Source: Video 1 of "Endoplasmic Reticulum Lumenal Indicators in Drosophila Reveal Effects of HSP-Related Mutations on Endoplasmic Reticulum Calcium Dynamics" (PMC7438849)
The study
The authors made flies carrying GAL4-driven calcium sensors targeted to the ER lumen, and recorded from axons and presynaptic terminals of identified larval motor neurons during electrical nerve stimulation.

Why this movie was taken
It is a representative recording of presynaptic terminals in a dissected third-instar larva, at the muscle 6/7 neuromuscular junction. Two sensors are expressed in the same RP5 Type Is motor neuron with FMR-GMR27E09-GAL4; no ER-shaping mutation is mentioned for this movie. Green is ER-GCaMP6-210, reporting calcium in the ER lumen; magenta is jRCaMP1b, reporting calcium in the cytoplasm. Both brighten when calcium rises. The yellow line is the measured region. The cut nerve was stimulated at 20 Hz; the methods give 10 s of baseline, then 2 s of stimulation. Wide-field imaging, acquired at 10 frames per second; the movie has 80 frames and its printed clock runs from 00:00 to 00:39 (read as min:s, so about 0.5 s per frame). Scale bar 5 µm.

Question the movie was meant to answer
How, if at all, does each sensor's signal change over time in the terminal when the nerve is stimulated?

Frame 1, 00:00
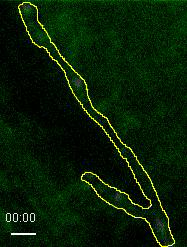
The outlined branches belong to the presynaptic terminal of an RP5 Type Is motor neuron, whose swellings, the boutons, release glutamate onto body-wall muscles 6 and 7. ER tubules are known to run continuously through such axons and into their boutons. In this kind of terminal, action potentials open voltage-gated calcium channels, calcium enters and triggers vesicle fusion, and pumps and mitochondria then clear it. The ER pump SERCA uses ATP to move calcium into the lumen, while IP3 or ryanodine receptors can let it out. Stimulating the cut nerve therefore asks whether the ER acts as a sink, filling as cytoplasmic calcium rises, or as a source, emptying.

The terminal now appears to be at rest, as expected of a cut motor axon before stimulation. jRCaMP1b is nearly dark, leaving only faint spots in a few boutons, which fits low cytoplasmic calcium. ER-GCaMP6-210 is dim but measurable, on average about twice the haze around the terminal, and it is brightest in the bouton at the far end of the long branch, as far as the field shows. Dimness does not mean the ER is empty: this low-affinity sensor can be dim with an only partly filled lumen, low expression or little ER per bouton. The brighter boutons may hold more ER or more sensor. This frame is the baseline, so only later changes can be interpreted.

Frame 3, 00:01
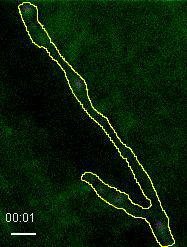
The motor neuron terminal stays at rest: neither jRCaMP1b nor ER-GCaMP6-210 changes beyond frame-to-frame noise, so there is no sign yet of a volley of action potentials reaching the boutons. The faint jRCaMP1b spots persist in the same boutons at both ends of the terminal, in the middle of the long branch and in the side branch. A brief local calcium release would be expected to flare and fade, so these spots more likely mark where sensor or cytoplasm is concentrated, though one second is short for judging this.

Steady signals are what a resting balance would give, with plasma-membrane pumps and SERCA probably offsetting slow calcium leaks into the cytoplasm. The movie cannot show those fluxes directly. In a single dim bouton a small lumenal drift would be lost in noise, but averaged over the whole terminal a change of more than a few percent would stand out, and none does.

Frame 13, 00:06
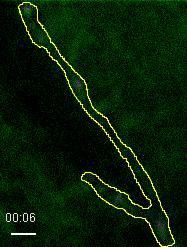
The motor neuron terminal is still at rest, and neither sensor shows a sustained change in any bouton over these five seconds. The nerve is cut, so the larva's central locomotor circuits can no longer drive RP5. The lack of any jRCaMP1b flare suggests that no burst of action potentials is arriving spontaneously either, although a single spike might be too small to see here.

The faint jRCaMP1b spots stay in the same boutons throughout. That strengthens the earlier reading that they mark concentrated sensor or thicker cytoplasm rather than brief calcium release, though steadily higher local calcium is not excluded. ER-GCaMP6-210 shows no clear filling or emptying of the lumen. The largest flicker lies over the muscle, outside the terminal, and is noise in a dim background, so it says nothing about the neuron's ER. A later rise shared across the boutons would therefore stand out as evoked.

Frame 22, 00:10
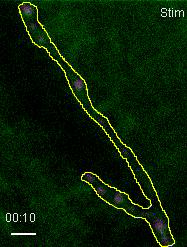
Action potentials have now reached the RP5 terminal, and calcium is rising in the cytoplasm of its boutons. jRCaMP1b stays at or within a few percent of baseline up to 10 s, when the stated baseline period ends, then brightens within about half a second, time for roughly ten stimuli at 20 Hz; averaged over the terminal it nearly doubles. Boutons at both ends, mid-branch and along the side branch respond together, as expected when spikes invade every branch within milliseconds; a slow calcium wave spreading from one site should have lagged between them. The likely source is entry through voltage-gated channels, chiefly Cacophony at fly active zones.

The boutons faintly visible at rest are now among the brightest, which fits more sensor or cytoplasm there, while others emerge from near darkness. The thin connecting segments respond little, probably because they hold less cytoplasm and fewer channels.

ER-GCaMP6-210 has not fallen. Averaged over the terminal it is about 7% up, just clear of the noise but too little to see in any one bouton, so the lumen may be starting to fill. In wild-type Type Is terminals on another muscle, stimulation first caused a brief lumenal drop, read as calcium release (PMC10072275). None is seen here, so there is no evidence that ER release drives this rise, though at half a second per frame a brief or small one could be missed.

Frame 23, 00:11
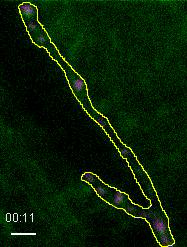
Calcium is still climbing in the cytoplasm of the RP5 boutons, and the ER lumen has begun to fill at the same time. jRCaMP1b rises by roughly a further half of its first step across the terminal, most clearly in the end bouton, mid-branch and near the branch point, while the outer side-branch boutons have almost levelled off. At 20 Hz a spike arrives every 50 ms, probably before the calcium from the last one is cleared, so calcium builds up until plasma-membrane pumps, SERCA and mitochondria remove it as fast as it enters. The stimulation label has gone, but the stated 2 s train should still be running and the cytoplasm shows no recovery, so the label probably marks only the onset.

ER-GCaMP6-210 is now higher in most boutons along both branches, by about a quarter in the end bouton and side-branch tip and by about a sixth on average across the terminal. The muscle haze does not change, so the rise belongs to the neuron. Filling that starts within about a second of entry is what SERCA would give as it takes up incoming calcium; no bouton shows emptying, so ER release still gains no support.

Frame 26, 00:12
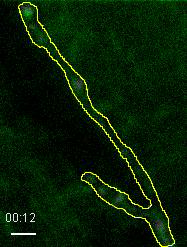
Calcium is now leaving the cytoplasm of the RP5 boutons while the ER lumen keeps filling along the whole terminal. jRCaMP1b peaks near 11.5 s, has slipped by about a fifth of its rise at 12 s, and half a second later has lost some 85% of it in all the responding boutons together. That timing matches the end of a 2 s train, supporting the idea that the label marked only its onset: entry stops, while plasma-membrane pumps, SERCA and mitochondria probably keep clearing calcium. The fall is about as fast as jRCaMP1b itself can report, with a half-decay near 0.5 s in mouse cortex (PMC4846379), so the calcium may drop faster still.

ER-GCaMP6-210 brightens over the same interval in the end bouton, its neighbours, the mid-branch bouton, the side branch and the boutons near the branch point. By 12.5 s the terminal average is about a third above rest. The lumen gains calcium while one sensor rises and keeps its gain while the other falls, which argues against bleed-through or mislocalised sensor and favours the ER as a sink, probably through SERCA. The end bouton stands out most because it was already the brightest at rest; in proportion, the side-branch boutons and the near neighbour fill about as much.

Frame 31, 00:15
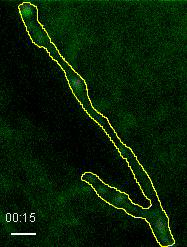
The ER lumen stays loaded with calcium after the boutons' cytoplasm has recovered. jRCaMP1b is back at its faint resting spots by about 13 s, whereas ER-GCaMP6-210 edges a little higher and reaches its peak near 15 s, with the terminal average almost 40% above rest before haze is subtracted. The gain is shared: the end bouton and its neighbours, the mid-branch bouton, the side branch and the branch-point boutons are all clearly above rest.

The two compartments therefore have different time courses: cytoplasmic calcium falls within about a second once entry stops, while the ER holds its gain. SERCA probably captured part of the evoked load, and the small further rise suggests it is still taking up residual calcium too low for jRCaMP1b to show; the sensor's own response could add a short lag. A low-affinity sensor should release calcium quickly, so slow sensor unbinding is a less likely explanation for the persistence. Lumenal pH could also affect GCaMP brightness, and this movie cannot exclude that. No bouton shows lumenal emptying, which still favours the ER as a sink.

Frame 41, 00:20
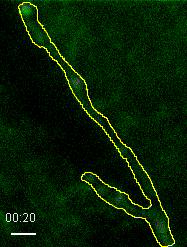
The ER lumen along the whole terminal holds its extra calcium on a plateau for these five seconds, while the cytoplasm stays near rest. ER-GCaMP6-210 neither rises nor falls measurably in the terminal as a whole between 15 and 20 s, and the end bouton, the mid-branch bouton, the side branch and the branch-point boutons all remain clearly brighter than before stimulation. Net filling has therefore ended: SERCA uptake is probably now nearly balanced by leak through the ER membrane. Any calcium leaking out must be cleared as fast as it appears, because jRCaMP1b shows only the faint spots seen at rest and no second rise.

Both branches hold the gain together, as expected if every bouton took up calcium that had entered locally, rather than one bouton filling and passing it along. A continuous lumen could even out small differences, but with every bouton raised the movie cannot separate local uptake from diffusion through the tubules. The end bouton remains the most conspicuous, as it was at rest, which fits more ER or sensor there.

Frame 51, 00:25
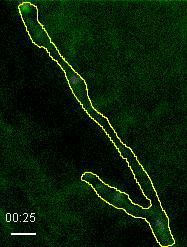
The ER has begun to give up its extra calcium slowly, in boutons along both branches, while the cytoplasm stays at rest. By 25 s, about 13 s after the train should have ended, ER-GCaMP6-210 across the terminal has lost roughly a fifth of its gain. The end bouton, mid-branch, side-branch and branch-point boutons all decline while staying above their pre-stimulation levels. jRCaMP1b shows only the faint resting spots, with no new rise in any bouton. The boutons shift together by well under a micrometre during this time, and the end bouton lies close to the edge of the field, so its dimming alone would be hard to trust; the shared decline, which persists when the boutons are followed, is not explained by that. The muscle haze dims by only a few percent, too little for bleaching to be the main cause.

Such slow loss suggests that leak through the ER membrane only slightly outweighs SERCA re-uptake, and lumenal buffers such as calreticulin may help retain the calcium. The net leak is too slow to raise cytoplasmic calcium visibly.

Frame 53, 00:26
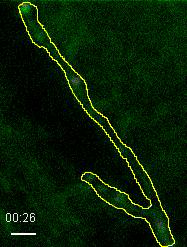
The RP5 terminal is still in its slow recovery phase, with no new calcium event in either compartment over this second. ER-GCaMP6-210 stays above its resting level along both branches. The end bouton flickers more than anything else in the field, because it is the brightest lumenal region and also shifts slightly, but the terminal as a whole does not change measurably. jRCaMP1b remains as faint resting spots in the end, mid-branch and branch-point boutons, so any calcium leaking from the ER is still being cleared without a visible cytoplasmic rise.

A second is short compared with the slow lumenal decline already under way, which removes only a few percent of the gain per second. This steadiness therefore fits continued slow loss and does not show that SERCA re-uptake has come to match the leak.

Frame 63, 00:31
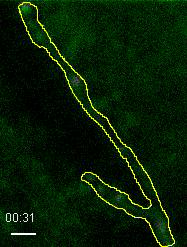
The ER along the terminal is steadily losing its added calcium: about 19 s after the train should have ended, roughly 60% of the gain remains. ER-GCaMP6-210 declines in boutons on both branches, including the end, mid-branch, side-branch and branch-point boutons, yet most still lie above their resting level. The loss runs through the whole five seconds at a similar pace to before, so it supports slow net leak rather than a balance of leak and SERCA re-uptake. The muscle haze has dimmed by only a few percent since the start, so bleaching can contribute little, although a slight focus change could add to it.

jRCaMP1b shows no matching rise, only the faint resting spots in the mid-branch, side-branch and branch-point boutons. If calcium is leaving the lumen, it is probably trickling through leak pathways slowly enough for plasma-membrane pumps and exchangers to remove it; a large release through IP3 or ryanodine receptors would be harder to hide. The boutons would thus clear their load in two stages: fast removal from the cytoplasm, then slow return of the stored share.

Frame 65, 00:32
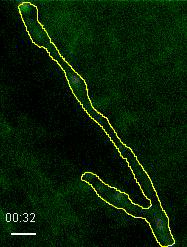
The RP5 terminal continues its slow recovery, with no new calcium event in either compartment over this interval. The ER still holds more than half of its added calcium about 20 s after the train should have ended. The end bouton's ER-GCaMP6-210 flickers up and then back, which is noise and slight movement in the brightest lumenal region, while the terminal as a whole changes no more than its noise. A leak that removes a few percent of the gain per second would not show over one second, so this interval neither confirms nor contradicts the decline.

jRCaMP1b stays at its faint resting spots mid-branch, along the side branch and near the branch point. The cytoplasm is therefore not receiving calcium faster than plasma-membrane pumps and exchangers can remove it, which again gives no support to a sudden release through IP3 or ryanodine receptors.

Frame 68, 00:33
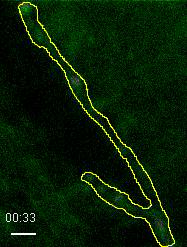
The RP5 terminal shows no abrupt change over this interval, and its ER remains partly loaded about 21 s after the train should have ended. In the end bouton, ER-GCaMP6-210 flickers around the same level, but averaged over the terminal the signal keeps edging down at about its earlier rate, leaving roughly half of the gain. The apparent pause in the end bouton is therefore noise rather than evidence that SERCA re-uptake has caught up with the leak; net loss probably continues in the boutons of both branches.

jRCaMP1b shows only its faint spots in the mid-branch, side-branch and branch-point boutons, with no shared rise like the evoked one, so there is no sign of renewed spiking or of a large release from the ER.

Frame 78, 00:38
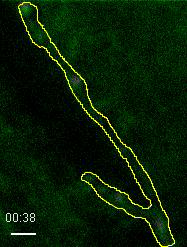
The RP5 terminal ends close to rest in its cytoplasm, while its ER still holds roughly 40% of the added calcium about 26 s after the train should have ended. ER-GCaMP6-210 keeps declining over these five seconds, a little more slowly than before. The loss is clearest when the terminal is averaged, because the end bouton alone flickers too much to show it. Leak thus still slightly outweighs SERCA re-uptake, probably with a smaller driving force as the lumen empties towards its resting level.

jRCaMP1b keeps its faint spots in the mid-branch, side-branch and branch-point boutons, much as before stimulation, with no second rise.

Across the movie, then, cytoplasmic calcium rises within about half a second in all the responding boutons and is back near rest within about a second of the train's end. Lumenal calcium starts up almost as soon, peaks about 3 s later than the cytoplasm and outlasts it by tens of seconds, in boutons along both branches. That order favours the ER as a sink for entering calcium, but without blocking SERCA the movie cannot prove the route.

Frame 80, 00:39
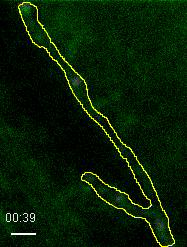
The RP5 terminal did not visibly change over this last interval. jRCaMP1b stays at its faint resting spots in the mid-branch, side-branch and branch-point boutons, so cytoplasmic calcium remains near baseline with no sign of renewed spiking or release from the ER. ER-GCaMP6-210, averaged over the terminal, still sits above its pre-stimulation level, with a little over a third of its gain left about 27 s after the train should have ended. The end bouton, side-branch and branch-point boutons are the clearest contributors; the dimmer gains, such as that in the second neighbour of the end bouton, are no longer distinguishable from rest.

The recording therefore stops before it shows the lumen returning fully to rest. One second is too short to show the slow net loss, which probably continues as leak slightly exceeds SERCA re-uptake. A longer recording would be needed to tell whether the lumen returns to its old level or settles above it.

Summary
Action potentials open voltage-gated channels in motor neuron boutons; the entering calcium triggers glutamate release and must then be cleared. Here the RP5 terminal rested until about 10 s, with jRCaMP1b near dark and ER-GCaMP6-210 dim. At stimulation onset, cytoplasmic calcium rose within about half a second in boutons along both branches together, as expected from invading spikes. It peaked near 11.5 s, fell sharply around 12 s, when the 2 s train should have ended, and was near rest by 13 s.

The ER lumen followed a slower course, and it did so along the whole terminal. ER-GCaMP6-210 was clearly rising in most boutons by 11 s, while cytoplasmic calcium was still climbing. It kept rising as jRCaMP1b fell, peaked near 15 s, held a plateau to about 20 s and then declined slowly, losing about half its gain by roughly 33 s and keeping a little over a third at 39 s. SERCA probably captured part of the load, and slow leak later returned it for removal from the cytoplasm. No bouton showed lumenal emptying below rest.

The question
The movie answers this for both sensors. jRCaMP1b rises at stimulation in many boutons (baseline at 0 s, high at 11 s) and falls back quickly (most of its rise lost by 12.5 s, near rest at 15 s). ER-GCaMP6-210 also rises, more slowly and for much longer: averaged over the terminal it is about a sixth above rest at 11 s, a third at 12.5 s and nearly 40% at 15 s, then still clearly raised at 25 s and slightly raised at 39 s. These figures include the haze, so the true relative rise is larger.

The surrounding muscle shows no such rise, and lumenal signal does not drop when jRCaMP1b does, so neither haze nor bleed-through explains it. The order favours the ER as a calcium sink, but one terminal, one train and no SERCA block cannot prove the route. Wild-type Type Is terminals on another muscle showed a brief lumenal drop before filling (PMC10072275); none is seen here, but one shorter than half a second could be missed.

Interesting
First, the end bouton looks like the only one that fills, yet its gain is in proportion to a resting signal that was already the brightest. After local haze is removed, its lumenal signal about doubles, as it does in the outer side-branch boutons and its near neighbour, while the mid-branch bouton rises by about 40%. Most likely the end bouton has more ER or sensor, rather than a special uptake. Shared filling is fairly certain, its cause less so. Co-expressing a calcium-insensitive ER marker and repeating trains would separate these.

Second, the ER keeps much of its gain for more than twenty seconds after the cytoplasm recovers. This could leave a local memory of activity, affecting the next burst or mitochondria. Persistence is fairly certain, a function speculative. SERCA block, lumenal pH controls and paired trains at different intervals would test it.

Third, the boutons with faint resting jRCaMP1b spots are among the strongest evoked responders in absolute terms, but the relative rise is similar everywhere, about 2.5- to 4-fold. That points to more cytoplasm or sensor rather than denser channels; higher resting calcium remains possible. Confidence is moderate. A ratiometric calcium sensor and Cacophony labelling could distinguish these.

